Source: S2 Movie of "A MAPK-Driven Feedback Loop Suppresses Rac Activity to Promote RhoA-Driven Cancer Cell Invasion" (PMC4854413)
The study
The authors combine a Boolean model of EGF receptor signalling with experiments on cultured cancer cells, to study how signalling to the GTPases Rac1 and RhoA relates to the way cells migrate and invade.

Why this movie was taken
It compares GTPase activity with and without a MEK1/2 inhibitor. A2780 human ovarian cancer cells move on 3D cell-derived matrix. All were given cRGDfV, an αvβ3 integrin inhibitor used to promote recycling of α5β1 integrin. Top: Raichu-Rac1 FRET biosensor; bottom: Raichu-RhoA biosensor. Left: DMSO (vehicle); right: PD184352 (MEK1/2 inhibitor, 1 µM). Each panel is a different cell. Colour shows the FRET ratio, not protein amount: red is high GTPase activity, green is low; the meaning of white is not stated. Background was removed by thresholding, so black areas, including those inside cells, are not necessarily structures. Spinning disc confocal, 63x objective, one frame every 15 s, 20 frames, clock 0 to 285 s. No scale bar. The panels do not mark which end is the cell front.

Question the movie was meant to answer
Does MEK1/2 inhibition change Rac1 or RhoA activity in migrating cells, and if so, where in the cell?

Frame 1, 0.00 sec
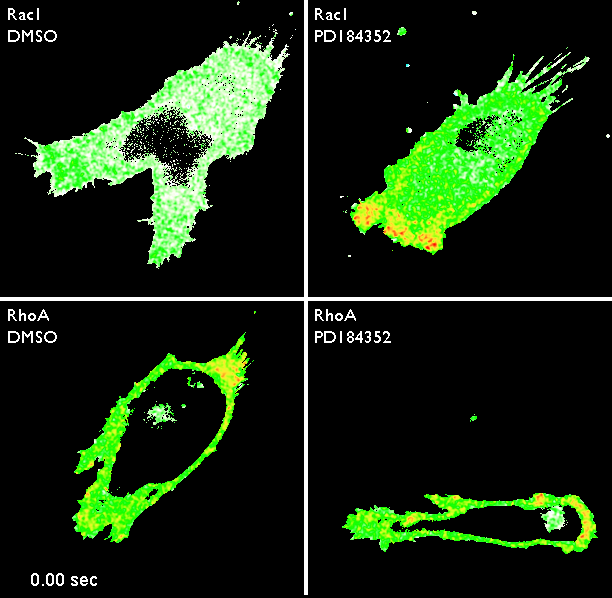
A2780 ovarian cancer cells crawl through fibrous matrix by gripping it with integrins and remodelling actin. Rac1 typically drives branched actin and broad, sheet-like protrusion, while RhoA drives actomyosin contraction and, through formins, unbranched actin. GEFs load both with GTP and GAPs switch them off, and the Raichu sensors report that local balance as FRET. In earlier work on these cells, cRGDfV-promoted α5β1 recycling favoured EGFR signalling, low Rac1 and high RhoA at the front, and spiky pseudopods. PD184352 blocks MEK1/2, and therefore ERK activation, to test whether this arm helps set that balance.

The cells are already polarised in the first frame. The vehicle cell keeps Rac1 activity low throughout its three arms, whereas the MEK-inhibited cell concentrates active Rac1 at its lobed end, opposite long thin spikes. RhoA activity peaks at the spiky tip of the vehicle cell; the inhibited cell also has active RhoA, strongest around its rounded end and lower at the opposite, ragged end. Signal is missing from much of both RhoA cell bodies because of thresholding, so activity there is unknown.

The spikes could be filopodia at a front or retraction fibres at a rear; only movement can tell. With one cell per condition, the difference may also be cell-to-cell variation.

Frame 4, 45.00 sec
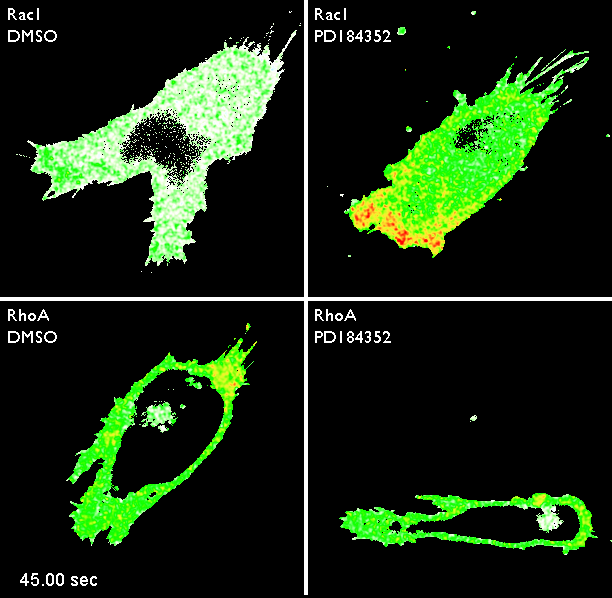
The MEK-inhibited cell keeps Rac1 activity focused at its lobed end, where the edge fills the clefts between lobes into a more continuous margin. This fits Rac1-driven branched actin pushing out a sheet, so this end is probably a front. The spikes opposite bend without clearly advancing, which fits retraction fibres but does not prove it. The vehicle cell stays low in Rac1 while its broad, spiky end draws back and leaves a long spike stretched behind the margin, so that end is probably its rear.

RhoA remains highest at the vehicle cell's spiky tip, where thin projections lengthen slightly, while the opposite end and a side lobe push outward. The cell may therefore be travelling away from its RhoA peak. In the inhibited cell, RhoA stays strongest around the rounded end, while the ragged end and a side prong creep outward. The rounded end may therefore be a contractile rear, but the displacement is small.

FRET rose and fell across whole cells within 45 s; the inhibited Rac1 cell surged at 15 s just as the vehicle Rac1 cell dipped. The persistent gradients are more informative than those swings.

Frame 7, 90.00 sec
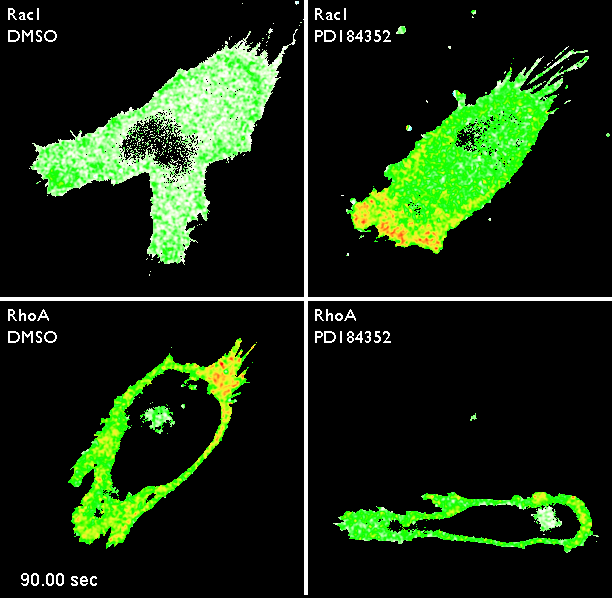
The MEK-inhibited RhoA cell now shows a direction of travel: its ragged end edges outward, its rounded end draws in slightly, and the perinuclear signal shifts the same way. RhoA activity stays stronger along the rounded margin, as expected if RhoA-driven actomyosin is pulling in the rear. The side prong that had crept out now shortens.

In the vehicle cell, RhoA still peaks at the spiky tip, yet the longest spike steadily shortens and the spike base starts to draw back, while the opposite end keeps edging outward. High RhoA therefore accompanies both spike extension and withdrawal, perhaps through formin and myosin activity, and the cell's movement points to this tip as a rear. The RhoA rise at 60 s fills each whole cell, so it is not a local signal; two separate cells rising together may be chance or a measurement shift.

The MEK-inhibited Rac1 cell keeps its active pool at the lobed end, but that edge smooths and draws back slightly, leaving its front identity unproven. The vehicle cell stays low in Rac1 as one arm's forked tip becomes blunt and the broad, spiky end slips back a little further.

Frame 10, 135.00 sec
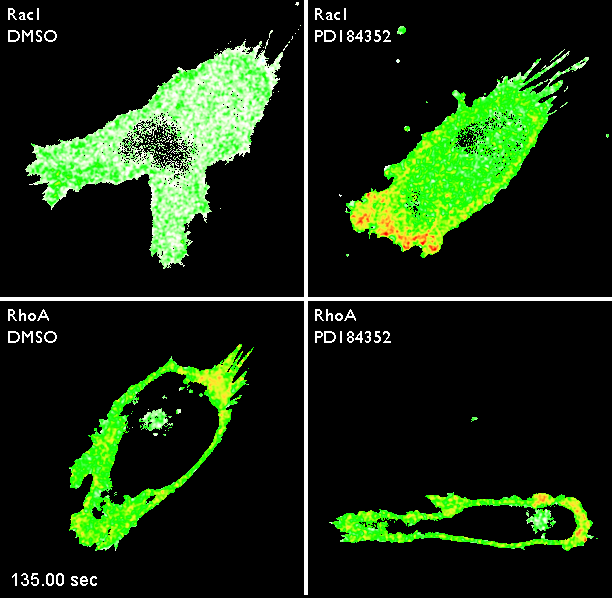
The MEK-inhibited RhoA cell keeps moving toward its ragged end: that tip creeps outward and the perinuclear signal follows, while the rounded margin draws in only slightly and holds the strongest RhoA activity. This continues to fit a contractile rear. Its late FRET rise spans the cell, so it is not yet evidence of a local burst.

In the vehicle cell, RhoA activity rises at the spiky tip by 105 s, then falls, although the tip remains the most active region. The membrane between spikes draws back while some spike tips stay where they were, so these spikes behave as retraction fibres still anchored to the matrix. Fixed tips beside a moving base argue against simple drift and for a retracting rear. The cleft at the opposite end fills in as that end advances.

The vehicle Rac1 cell splays and extends one arm's tip, where Rac1 is faintly higher than at the withdrawing broad end but shows no surge, so this small protrusion needs only low activity. The MEK-inhibited cell retains Rac1 activity at its lobed end through a brief cell-wide dip at 120 s, as small lobes push out again, probably by local actin assembly.

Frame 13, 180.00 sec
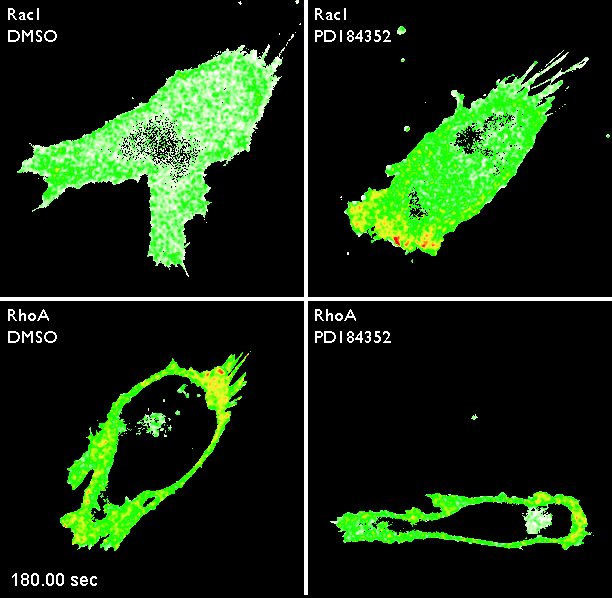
The vehicle RhoA cell keeps pushing out the end opposite its spikes. One corner sharpens and reaches outward while the clefts around it open, and the spike base draws back past spike tips that move little. This strengthens the case that the spiky tip is a rear, where persistently high RhoA could drive actomyosin contraction; in other migrating cells RhoA–ROCK coupling prevails at the rear (PMC7380942). The RhoA peak at 165 s is brief and cell-wide, involving the advancing corner too, so it cannot by itself explain this polarity.

The MEK-inhibited RhoA cell barely advances its ragged end, but its rounded margin draws in slightly and remains the most active region, though less strongly.

The vehicle Rac1 cell lengthens two prongs on one arm and a fine spike on another while Rac1 stays low. Formin-built actin bundles could support such thin extensions without much active Rac1. The MEK-inhibited cell keeps Rac1 active at its lobed end as that edge advances slowly, by about 1% of the cell's length in 45 s, so high local Rac1 does not make the edge move fast.

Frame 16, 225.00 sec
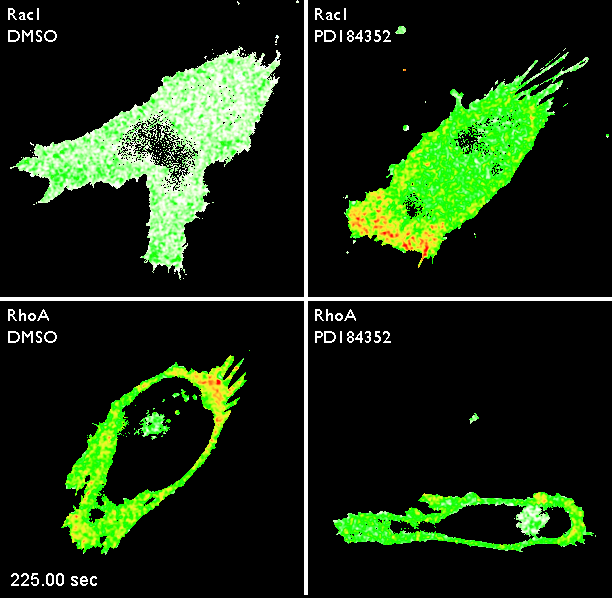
The MEK-inhibited Rac1 cell moves its lobed edge forward again, by about 1.5% of its length in 45 s, while the bases of the opposite spikes draw back. The cleft between its lobes fills in, as expected if Rac1 drives branched actin through WAVE and Arp2/3. With both ends moving the same way, this strongly supports a Rac1-rich front. Rac1 rises around that end at 225 s, but the rise is mostly cell-wide and the active zone stays about the front quarter of the cell. A patch behind the front has lost signal, so activity there is unknown. One corner puts out a thin spike within the last 15 s, so high Rac1 does not exclude spike formation here.

The vehicle Rac1 cell stays low as one arm's tip edges outward and the broad, spiky end keeps withdrawing.

The vehicle RhoA cell raises activity at the spiky tip by 225 s while the spike base withdraws. Its longest spike thins until only an isolated speck marks its tip, consistent with a stretched retraction fibre behind a contractile rear. At the opposite end, clefts that had opened now close as the membrane fills them.

The MEK-inhibited RhoA cell's perinuclear signal shifts toward the ragged end, where the side prong lengthens again but the leading tip stalls. RhoA at the rounded margin peaks briefly at 210 s, without a matching pull-in.

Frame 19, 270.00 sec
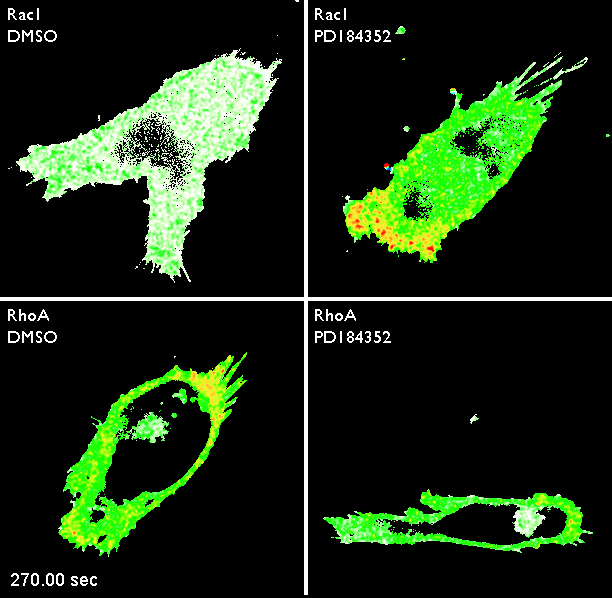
The MEK-inhibited RhoA cell resumes pushing out its ragged end, which sharpens into a longer tip while the perinuclear signal follows. The rounded margin draws in as fast as at any time so far, leaving thin fibres behind it, and keeps the highest RhoA, strengthening the case for a low-RhoA front and contractile rear. RhoA rises across the cell at 240 s, then falls at both ends while the pull-in continues, so rear movement does not track these swings.

The vehicle RhoA cell keeps the opposite end creeping outward and RhoA highest at the spiky tip, despite a whole-cell dip at 240 s. The long spike there is again continuous out to its former tip, so it remains anchored as the cell body moves away.

The MEK-inhibited Rac1 cell largely retracts its corner spike within 15 s and reopens a cleft between its lobes, while Rac1 dips across the cell at 255 s and recovers at the same end. That polarity is stable; the front creeps on and the spike bases opposite draw back further.

The vehicle Rac1 cell extends one arm and its fine spikes while another arm's tip blunts, all at low Rac1. Its broad end withdraws as a trailing fibre thins, breaks up and disappears, as a rear releasing its last attachment would.

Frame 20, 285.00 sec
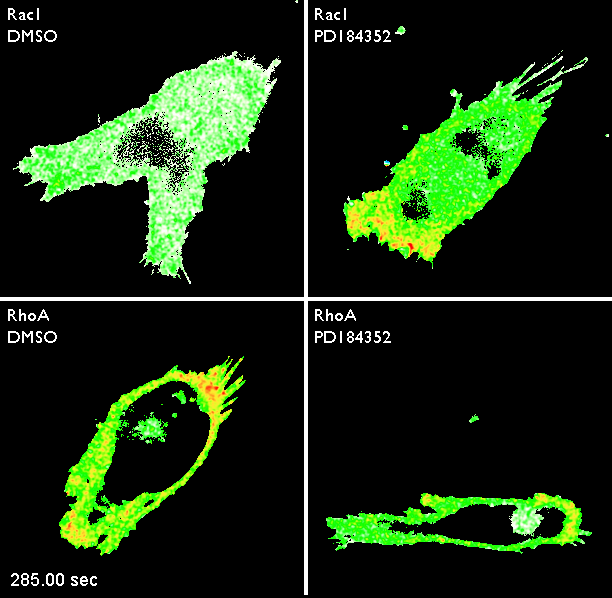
The vehicle RhoA cell ends with its highest activity at the base of its spikes, where formin-built actin and myosin tension could both operate. RhoA also rises around most of the margin, and the inhibited cell rises at the same time, so the surge may be partly measurement; the tip-high gradient persists. The longest spike shortens slightly, the spike base slips back again, and a cleft reopens between lobes at the opposite end.

The MEK-inhibited RhoA cell blunts its sharp tip, but the membrane beside it fills forward and another corner splays into fine projections, so the ragged end still advances while RhoA stays highest along the rounded margin. Earlier work allows spiky, high-RhoA fronts in these cells (PMC5134997), but both RhoA cells here travel away from their RhoA peak.

The inhibited Rac1 cell keeps active Rac1 at its lobed end, slightly lower, while a new thin spike appears at its corner and the edge pauses; the vehicle cell stays low. Across 285 s, MEK inhibition accompanies polarised Rac1 at a slowly advancing front and less RhoA at a protruding end. This fits MEK–ERK signalling restraining Rac1, for example through ERK's inhibition of the Rac1 activator Sos1 (PMC5134997), but one cell per condition cannot establish cause.

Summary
Migrating A2780 cells balance Rac1-driven branched actin, which extends sheets, against RhoA-driven contraction and formin-built filaments. The vehicle Rac1 cell kept activity low in all its arms (0–285 s) while it moved: its broad, spiky end withdrew and shed trailing fibres, and two narrower arms lengthened, one mainly between 90 and 225 s and the other after 180 s. The MEK-inhibited Rac1 cell held active Rac1 in about the front quarter, at its lobed end, throughout. That edge filled and reopened clefts and advanced slowly, by about 4% of cell length, while the bases of the opposite spikes drew back from anchored tips, as retraction fibres would.

The vehicle RhoA cell kept RhoA highest at its spiky end. The opposite end advanced from the start, and the spike base withdrew from about 90 s past spike tips that moved little, so this end is very probably a contractile rear. The MEK-inhibited RhoA cell held RhoA along its rounded margin, which drew in by about 5% of cell length as its low-RhoA ragged end advanced intermittently. Brief cell-wide FRET swings did not track movement and may be partly measurement; the gradients persisted.

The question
Partly. For Rac1, the contrast is clear in every frame: the MEK-inhibited cell has a zone of high activity at its lobed front (0, 90, 225 and 285 s), and the vehicle cell has only a faint rise in its advancing arms. For RhoA, both cells are richest at the rear, so the inhibitor did not visibly move RhoA from front to rear. The inhibited cell is lower in RhoA, more so at its advancing ragged end than at its rear (0–285 s). Separate MEK-inhibited, control-siRNA cells in the study's companion movie (S4) show the same polarity, with Rac1 high toward one narrow end and RhoA high at a rounded end and low at a narrow tip. The cells differ at time zero and there is one vehicle cell per sensor, so this movie cannot show that inhibition caused the differences.

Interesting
First, the vehicle cell withdraws its most RhoA-active, spiky end by 285 s while several spike tips stay nearly fixed. RhoA may be tensioning a rear there. I am fairly sure of the movement, which drift would not produce, and less sure of RhoA's role; a front caught while retracting is less likely. Longer tracking with myosin II and formin reporters, plus ROCK or formin inhibition, would separate these.

Second, the MEK-inhibited RhoA cell moves its perinuclear signal toward the ragged end by about 11% of cell length, twice as far as its rounded margin draws in. The nucleus or nearby organelles may be pulled forward before the rear releases. I am fairly sure of the shift, but the structure is unidentified; nuclear and Golgi markers, with myosin or dynein inhibition, would test this.

Third, the vehicle Rac1 cell extends arms at least as far as the MEK-inhibited cell moves its Rac1-rich edge, without a local Rac1 surge. Formins, Cdc42 or low Rac1 may suffice, since Rac1 is faintly higher in the advancing arms than at the withdrawing end, or the sensor may miss a small pool. I am fairly sure of the extension and unsure of the mechanism; acute Rac1, Arp2/3 or formin inhibition while tracking arm growth would tell.

